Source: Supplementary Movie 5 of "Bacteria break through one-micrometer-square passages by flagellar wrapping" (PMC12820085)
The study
The authors ask how bacteria with different arrangements of flagella move in passages about as wide as a cell. They built a PDMS microfluidic device ("Q-1D") with straight, parallel channels about 1 µm wide and deep, modelled on a narrow gut passage that a stinkbug's symbiont must cross. Cells suspended in viscous methylcellulose solution (about 0.4%) are trapped in the channels when the device is placed on the glass, so they start at scattered positions, and are filmed within 20 min.

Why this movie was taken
It shows Salmonella enterica, a model species with several flagella spread over the whole cell, for comparison with species whose flagella sit at one end. Phase contrast, 20x objective, no fluorescent marker; flagella are not labelled. Single panel; the channels run horizontally. Field 300 × 300 µm. The printed clock runs from 0.0 to 24.8 s over 125 frames, about 0.2 s apart. The species name is printed at lower left.

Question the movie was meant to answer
Whether and how do S. enterica cells move along the channels, and how does each cell's direction of travel behave over time?

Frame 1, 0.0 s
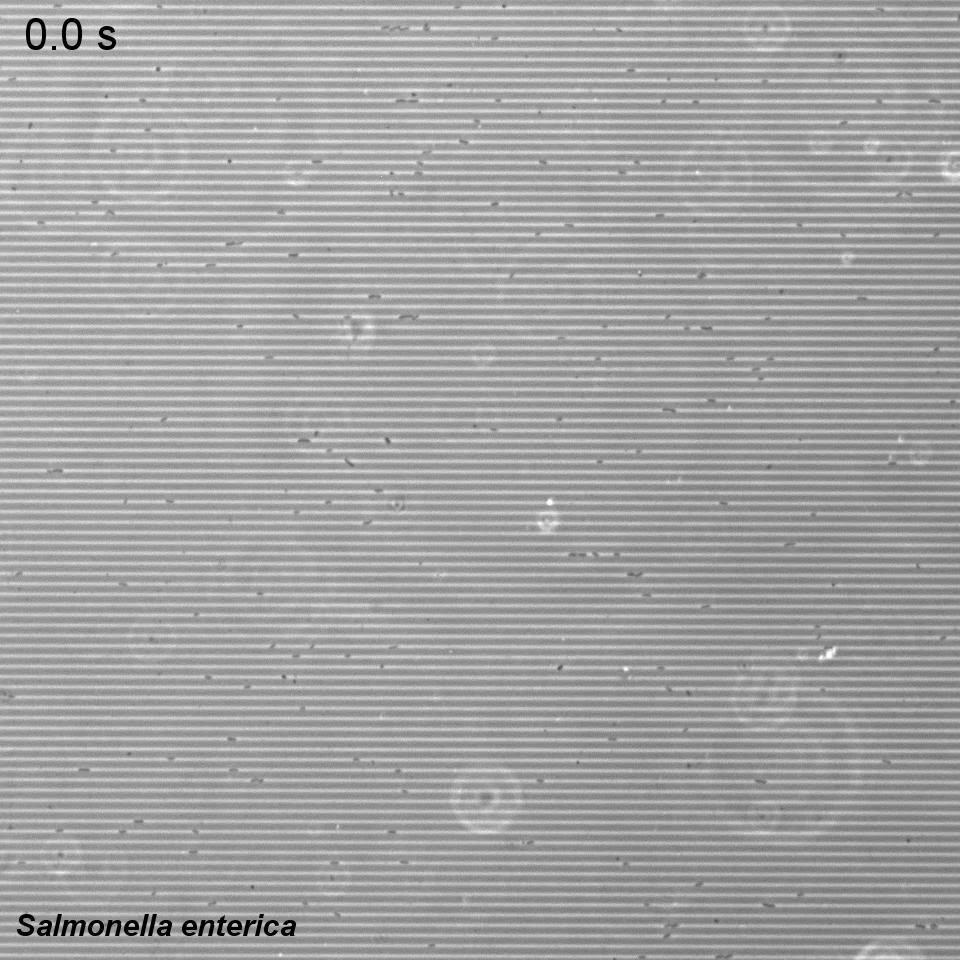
Each dark rod is a *Salmonella enterica* cell, about 2-3 µm long, which appears dark in phase because it is denser than the medium. Unlabelled flagella project from all over its surface. From other work, ion-driven rotary motors turn these helical filaments; when most spin counterclockwise, the filaments gather into a bundle behind the cell and push it. Phosphorylated CheY switches motors to clockwise, which loosens the bundle, and in open liquid the cell tumbles and leaves in a new direction.

A channel about as wide as the cell should remove most of that choice. The body can hardly turn, so a cell whose bundle comes apart can probably only stall, resume the same way, or reverse if the bundle re-forms at the other pole. Filaments arising from the sides must also fit between body and wall, where drag is high, so tight confinement may hinder bundling itself. The movie tests whether this propulsion still works here, and how long a heading lasts.

At the start, well over a hundred cells lie scattered through the channels, mostly singly and aligned with them, as expected from random trapping. A few sit end to end, either dividing pairs or neighbours in one channel, and a few lie obliquely, perhaps not fully confined. One frame cannot show which cells are swimming, or which way.

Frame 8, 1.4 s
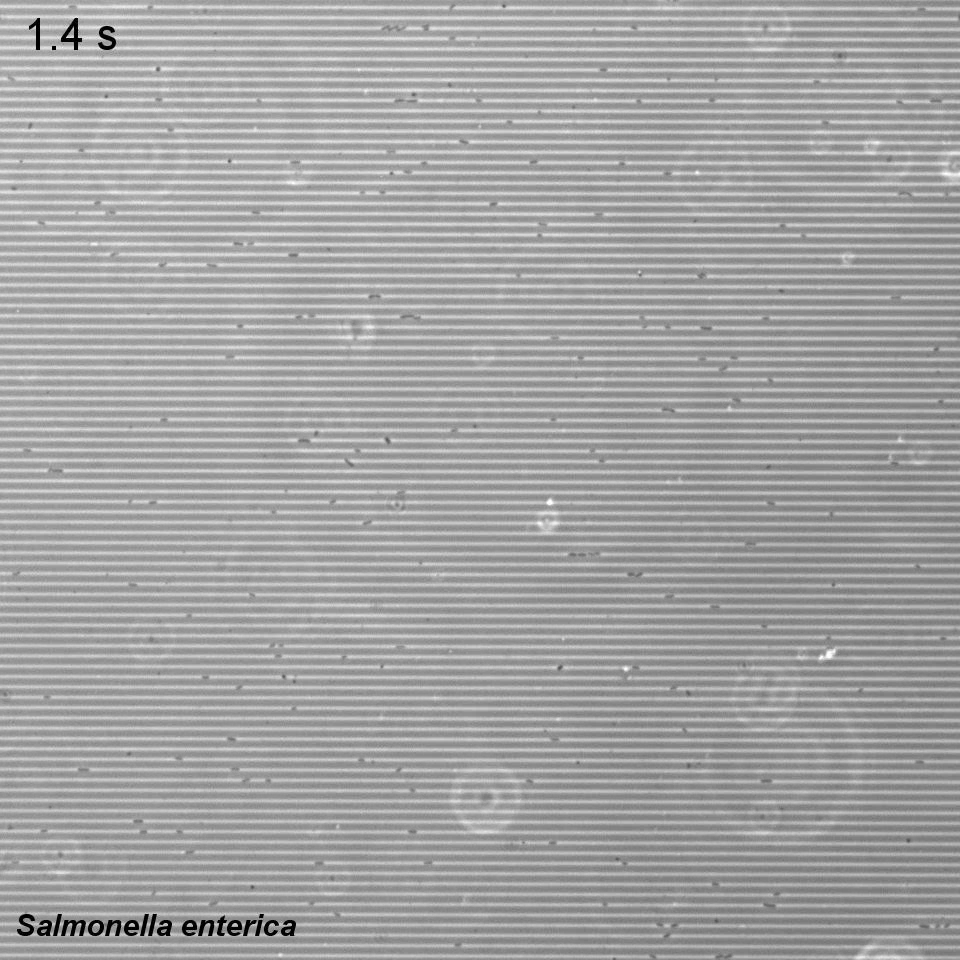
Many *Salmonella* cells swim in these narrow channels, so confinement has not abolished their propulsion. One cell covers about 19 µm in 1.4 s (roughly 14 µm/s), and several others advance about 8-18 µm. Cells in nearby channels travel in opposite directions, and fast swimmers share the field with motionless cells, which argues against bulk flow and for each cell powering itself. Steady progress suggests that a working bundle still pushes from behind, weakening the earlier idea that walls might prevent bundling, though the flagella are unseen. In open liquid, *Salmonella* often swims at 20-30 µm/s; wall drag and methylcellulose could both slow it here, and in other work non-tumbling *E. coli* fell to about half its free speed in 1.4 µm tunnels (PMC7214458).

Most swimmers keep their heading over this short time, but confinement does not fix it. The clearest case swims about 11 µm one way, turns near 0.8 s and swims about 8 µm back, with its nearest neighbour in the channel some 50 µm away. About 14 of nearly 100 moving cells turn back by over a micrometre, all out of reach of another cell. As the body can hardly turn around, a bundle re-formed at the opposite pole is the likeliest cause.

Other cells, including the thick oblique ones, barely move; they may be wedged, stuck to a wall, non-motile or paused without a bundle.

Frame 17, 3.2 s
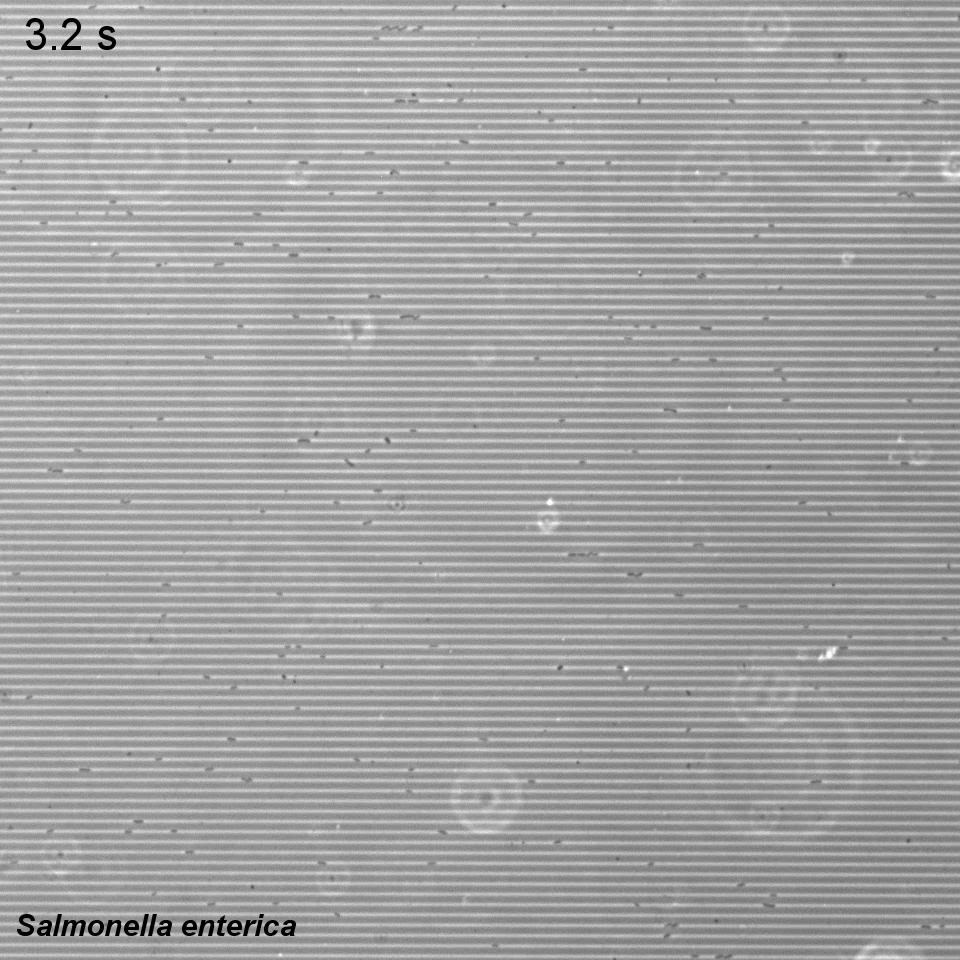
About a quarter of the moving *Salmonella* cells turn back untouched within these 1.8 s, so a heading in the channel is only temporary. In roughly 24 of 100 movers the cell retraces more than a micrometre with no neighbour within about 8 µm; one swims 5 µm, turns near 2.4 s and swims 4 µm back. The motors have probably switched and let the bundle re-form at the other pole. The rest travel steadily in either direction, the fastest covering about 22-24 µm (roughly 12-13 µm/s).

Two meetings show that collision has more than one outcome. In one channel a faint, fast swimmer runs into a darker neighbour near 1.8 s, overlaps it for most of a second, then leaves the way it came at about 10 µm/s while the darker cell keeps its direction. Their different contrast identifies the faint cell on both sides of the encounter, so it reversed and did not squeeze past. In another channel a faint swimmer reaches a darker, nearly still cell near 1.6 s; by 1.8 s the two lie side by side, and by 2.0 s the faint cell is on the far side. Here two cells do pass, so a channel nominally one cell wide leaves room for overlap.

The wedged-looking oblique cells remain in place.

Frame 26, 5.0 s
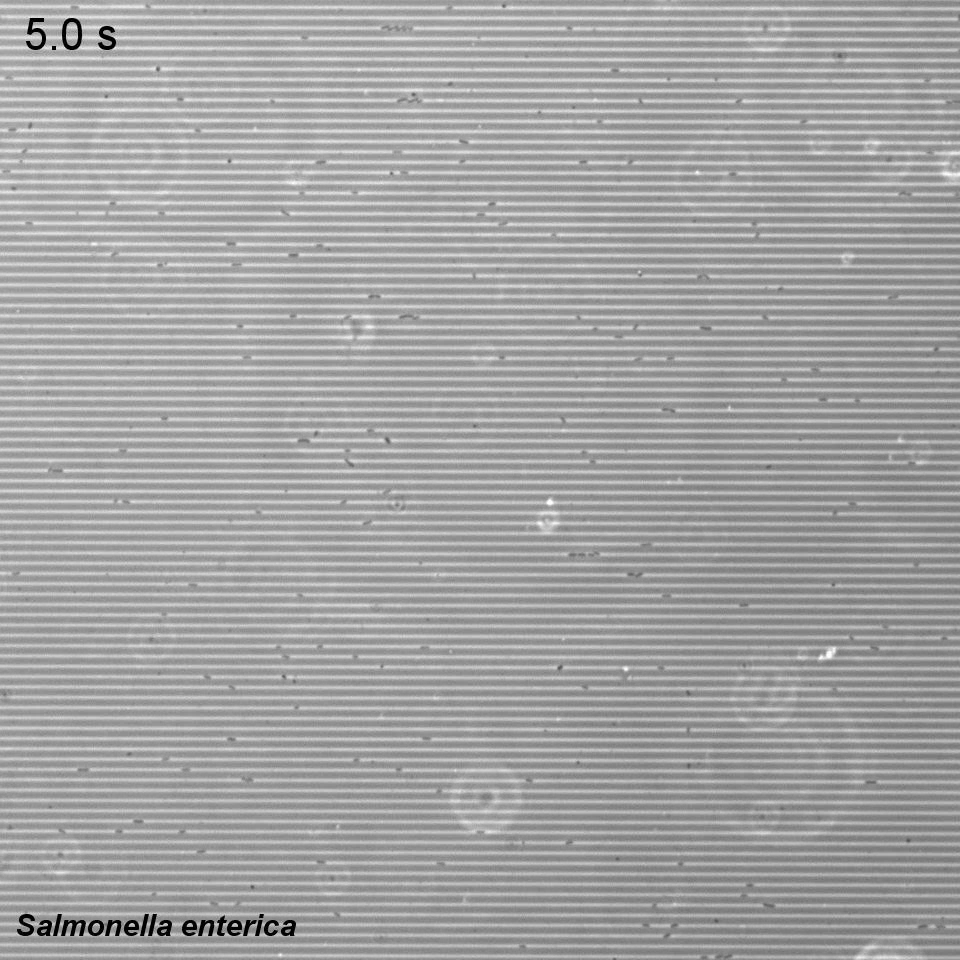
Many *Salmonella* cells make steady runs in these 1.8 s, but about a quarter of the movers turn back with nothing touching them. The clearest swims about 7 µm one way, turns near 3.8 s and swims 15 µm back, its nearest neighbour over 90 µm away; two others retrace 8-9 µm. Such sharp turns fit a bundle loosening and re-forming at the opposite pole. The cells that keep their heading cover 15-25 µm (about 8-14 µm/s) in either direction, so bundles can also stay assembled for longer than a typical open-liquid run of about 1 s. A brief loosening could go unnoticed if the cell then resumes the same way.

In one channel, two cells converge, shrinking their gap from about 38 to 10 µm. Bulk flow would carry both the same way, so this strengthens the case that each cell propels itself. If they keep their headings they should meet within a second, giving another test of whether contact triggers reversal. Elsewhere, two cells travel in file, both advancing 11-13 µm, so sharing a channel does not itself halt swimming.

The wedged-looking oblique cells and tight end-to-end groups make little progress, probably because they are stuck, blocked or non-motile.

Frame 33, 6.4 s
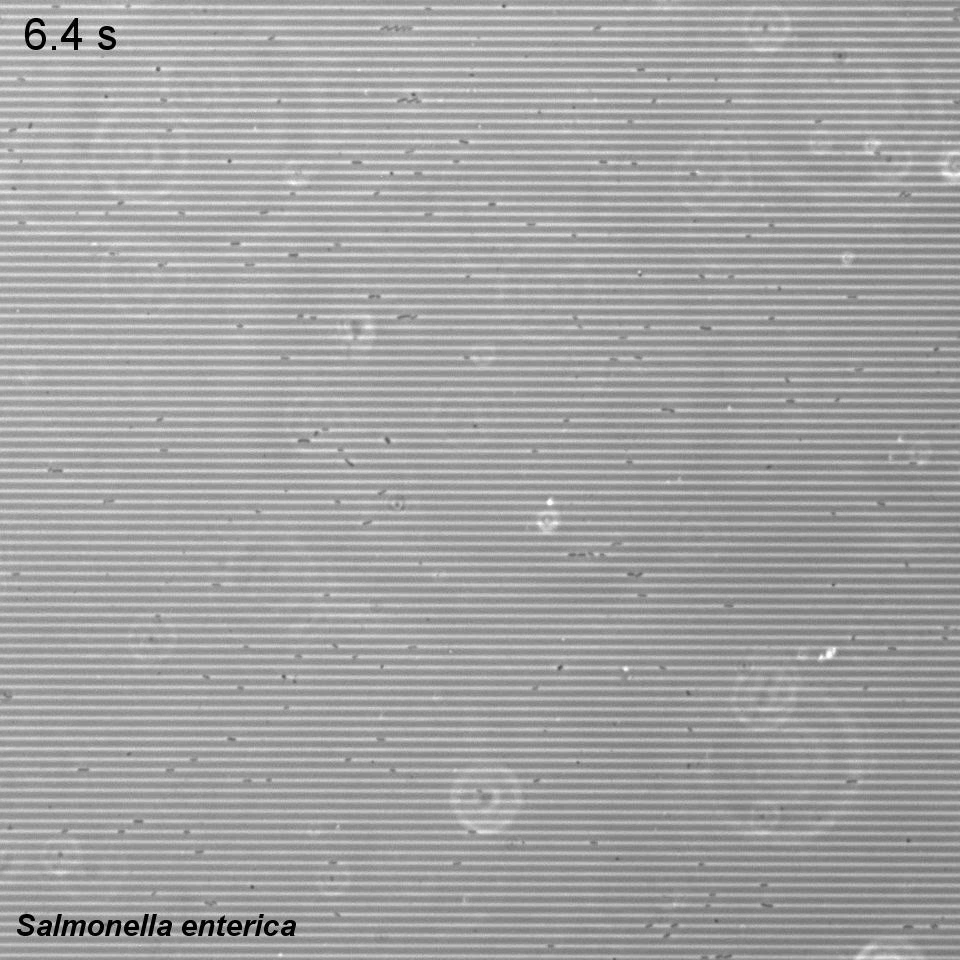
*Salmonella* cells turn back before they reach one another, so reversal here does not need a collision. The converging pair forecast to meet never does: one cell has already turned near 5.0 s and swims back, the other follows it until about 5.9 s and then turns too, and their centres come no closer than about 9 µm. Roughly 12 of 95 moving cells reverse untouched in this interval; one isolated cell swims 7 µm, turns near 5.8 s and returns 8 µm, its neighbour more than 70 µm away. A motor switch that lets the bundle re-form at the opposite pole would explain these turns, although a fluid-borne disturbance from a nearby swimmer could contribute in the pair.

Most others drive on evenly. Two cells that start almost side by side in adjacent channels separate by about 16 µm (11 µm/s) and 12 µm (8 µm/s), and another channel carries three cells one way and a fourth the other, which again rules out bulk flow as the main driver.

Elsewhere, two cells in one channel close to about 4 µm apart, mostly because one swims toward its slower neighbour. They have not yet met.

The oblique cells still stay put, probably wedged or attached.

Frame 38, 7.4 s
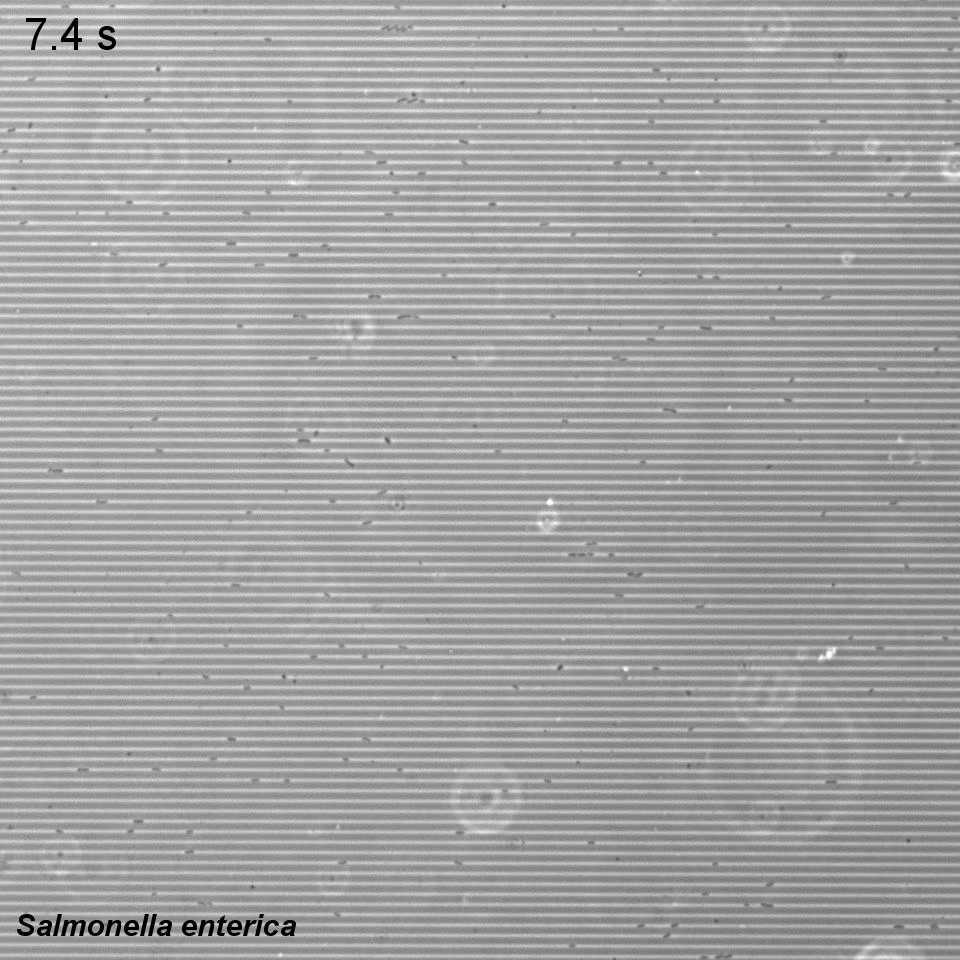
Most *Salmonella* swimmers keep their heading through this second, while two same-channel encounters show that contact does not make a cell back away at once. The pair that was about 4 µm apart closes to contact near 7.0 s and stays together until 7.4 s. In another channel, a cell advances about 6 µm toward a slower neighbour that has itself just turned to face it; they meet head-on near 7.0 s and by 7.2 s their bodies overlap in one short dark mass instead of stopping end to end.

With neither pair clearly separated, contact-triggered reversal gains no support so far. The motors may simply keep pushing, either jamming the cells or sliding one body along the other, but 0.4 s is too short to judge, and the unlabelled bundles could equally have loosened.

Unobstructed cells continue steadily: one covers about 13 µm in this second, others 5-9 µm, in both directions. A few still turn untouched; one swims about 6 µm and is coming back by 7.4 s, as if its bundle had just changed poles. The oblique cells remain in place.

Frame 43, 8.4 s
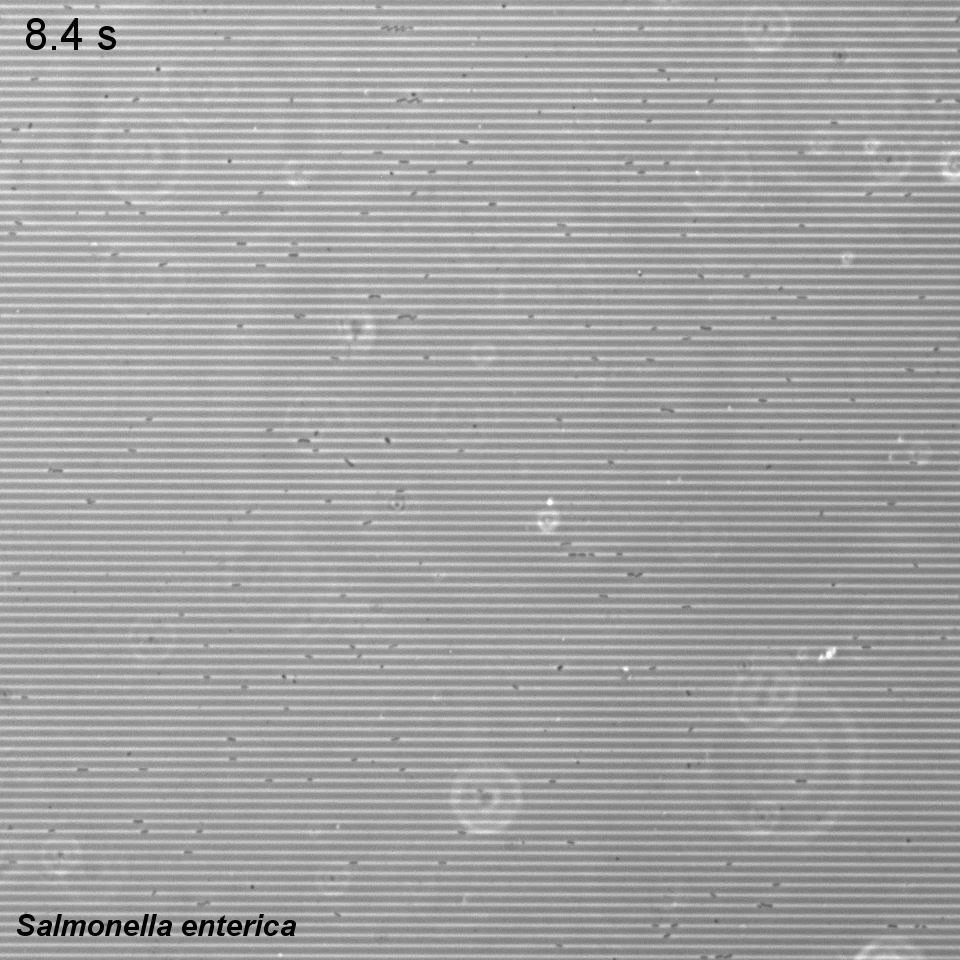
Most *Salmonella* swimmers hold their heading through this second, and two cells that met head-on in a channel can plainly end up swimming apart. The overlapping pair separates at once and steadily: one cell covers about 7 µm and the other about 9 µm the opposite way, leaving some 17 µm between them. Each is probably driven by its own working bundle. Either both reversed, with bundles re-forming at the other pole, or they squeezed past each other with their original bundles intact; the two cells look alike, so I cannot distinguish these. Other cells in contact stay together, so contact still does not reliably trigger retreat.

In that same channel, two other cells approach each other, closing their gap from about 44 to 28 µm, which sets up another encounter. Free swimmers elsewhere advance 8-10 µm in both directions. About five of some 85 moving cells turn back with no neighbour nearby, one swimming about 3 µm, turning near 7.8 s and returning 6 µm, so headings keep being renewed without collisions. The oblique cells remain in place.

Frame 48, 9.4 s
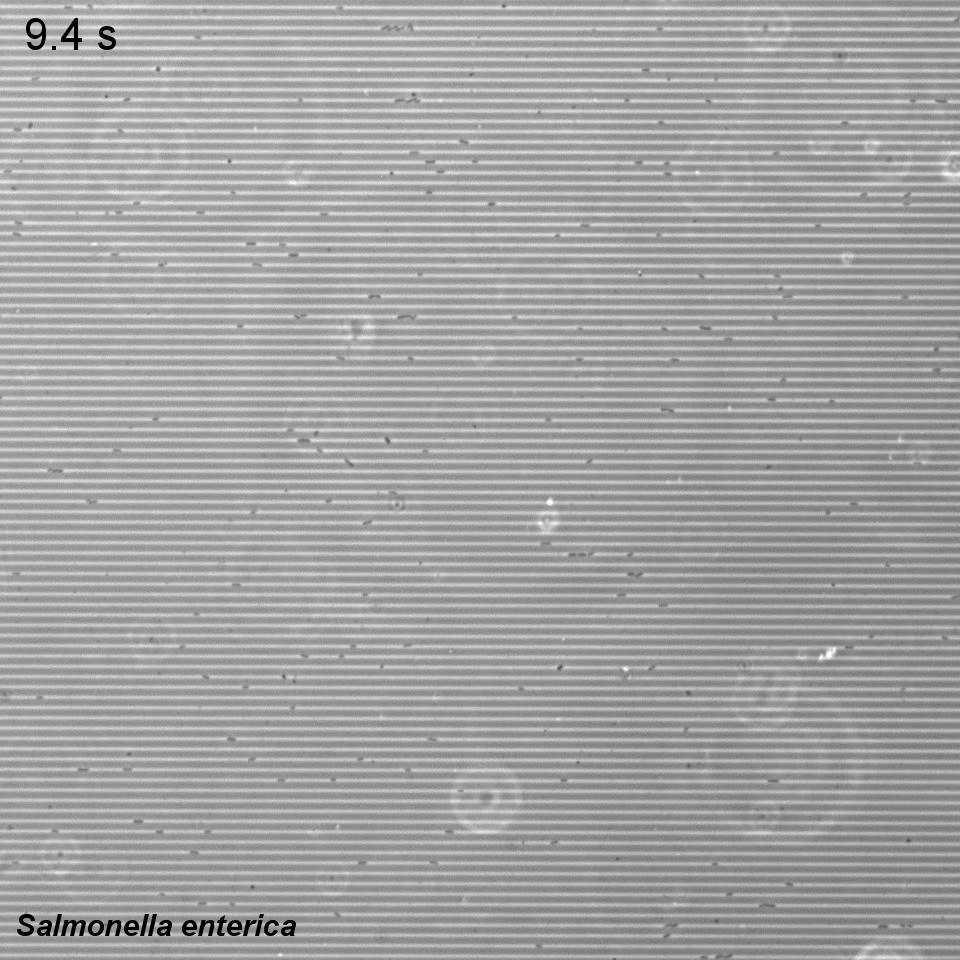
Most *Salmonella* swimmers keep their heading through this second, including the two cells that parted after their encounter. They move on by about 4-5 and 7-8 µm, widening their gap from 17 to about 29 µm. Their outward courses have now lasted about 2 s, so the separation was no brief recoil; each cell probably has a working bundle behind it, though this cannot show whether the cells reversed or squeezed past each other.

In the same channel, the converging pair closes more slowly than in the previous second, from about 28 to 21 µm, before any contact. Weaker thrust from partial bundle loosening or locally higher wall drag could explain this.

Elsewhere, three cells swim in file at about 7-12 µm/s, while another channel's pair converges from about 17 to 10 µm. Turns are rarer than in earlier intervals, but one cell 30 µm from any neighbour swims about 6 µm, turns near 9.0 s and comes 3 µm back, as a bundle re-forming at the other pole would produce. The oblique cells remain in place, so they still appear wedged, attached or non-motile.

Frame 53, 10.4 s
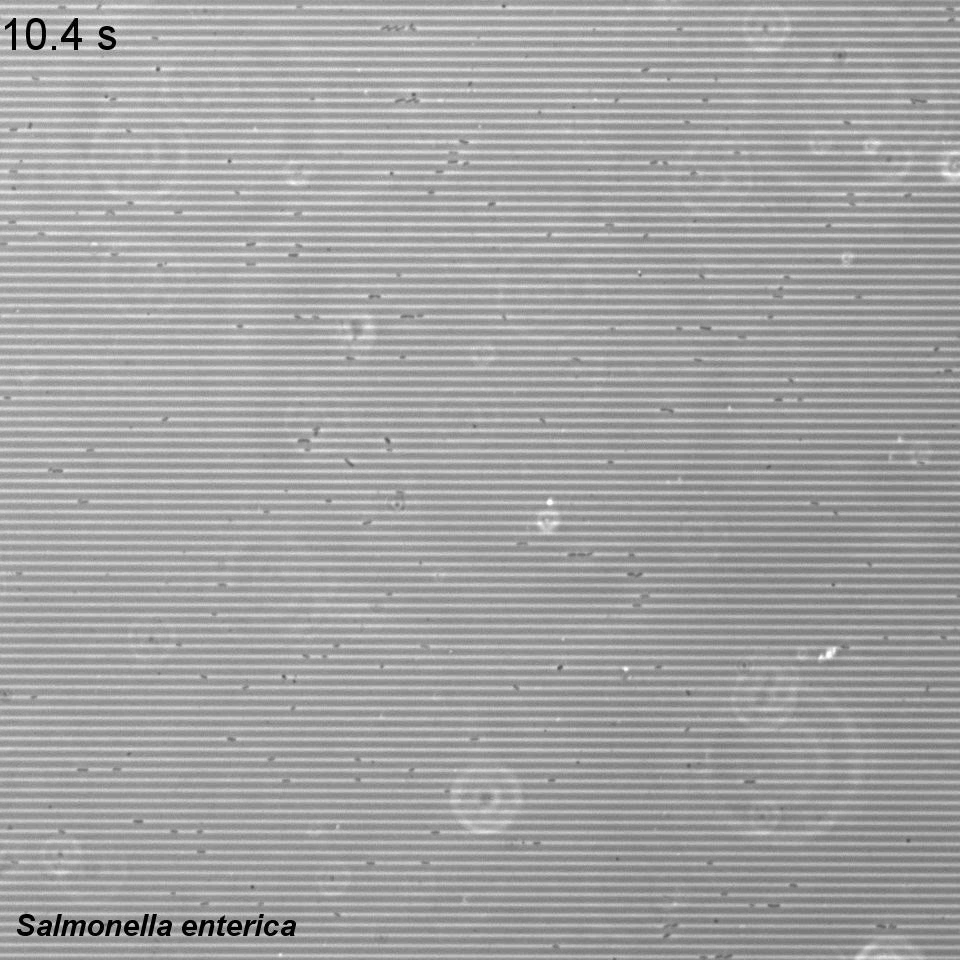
Most *Salmonella* swimmers still hold their heading, but some slow, stop and turn with nothing touching them. Of the two cells that parted earlier, one continues about 7 µm away. The other swims on about 3 µm, pauses for roughly half a second, and by 10.4 s has started back by 1-2 µm, with its nearest neighbour more than 30 µm away. Its bundle has probably loosened and begun to re-form at the other pole, so the thrust I credited to it did not last.

About seven of some 90 moving cells reverse untouched this second; one swims about 7 µm, turns near 10.0 s and returns 4 µm.

The converging pair in that channel narrows its gap from about 21 to 17 µm. In three other approaches, gaps shrink from about 14 to 4, 9 to 3-4 and 19 to 7 µm, largely because one cell outruns the other. None has clearly made contact, so these do not yet test contact-induced reversal.

Elsewhere, the fastest swimmers I can follow cover about 13 µm or more, in opposite directions. The oblique cells remain in place.

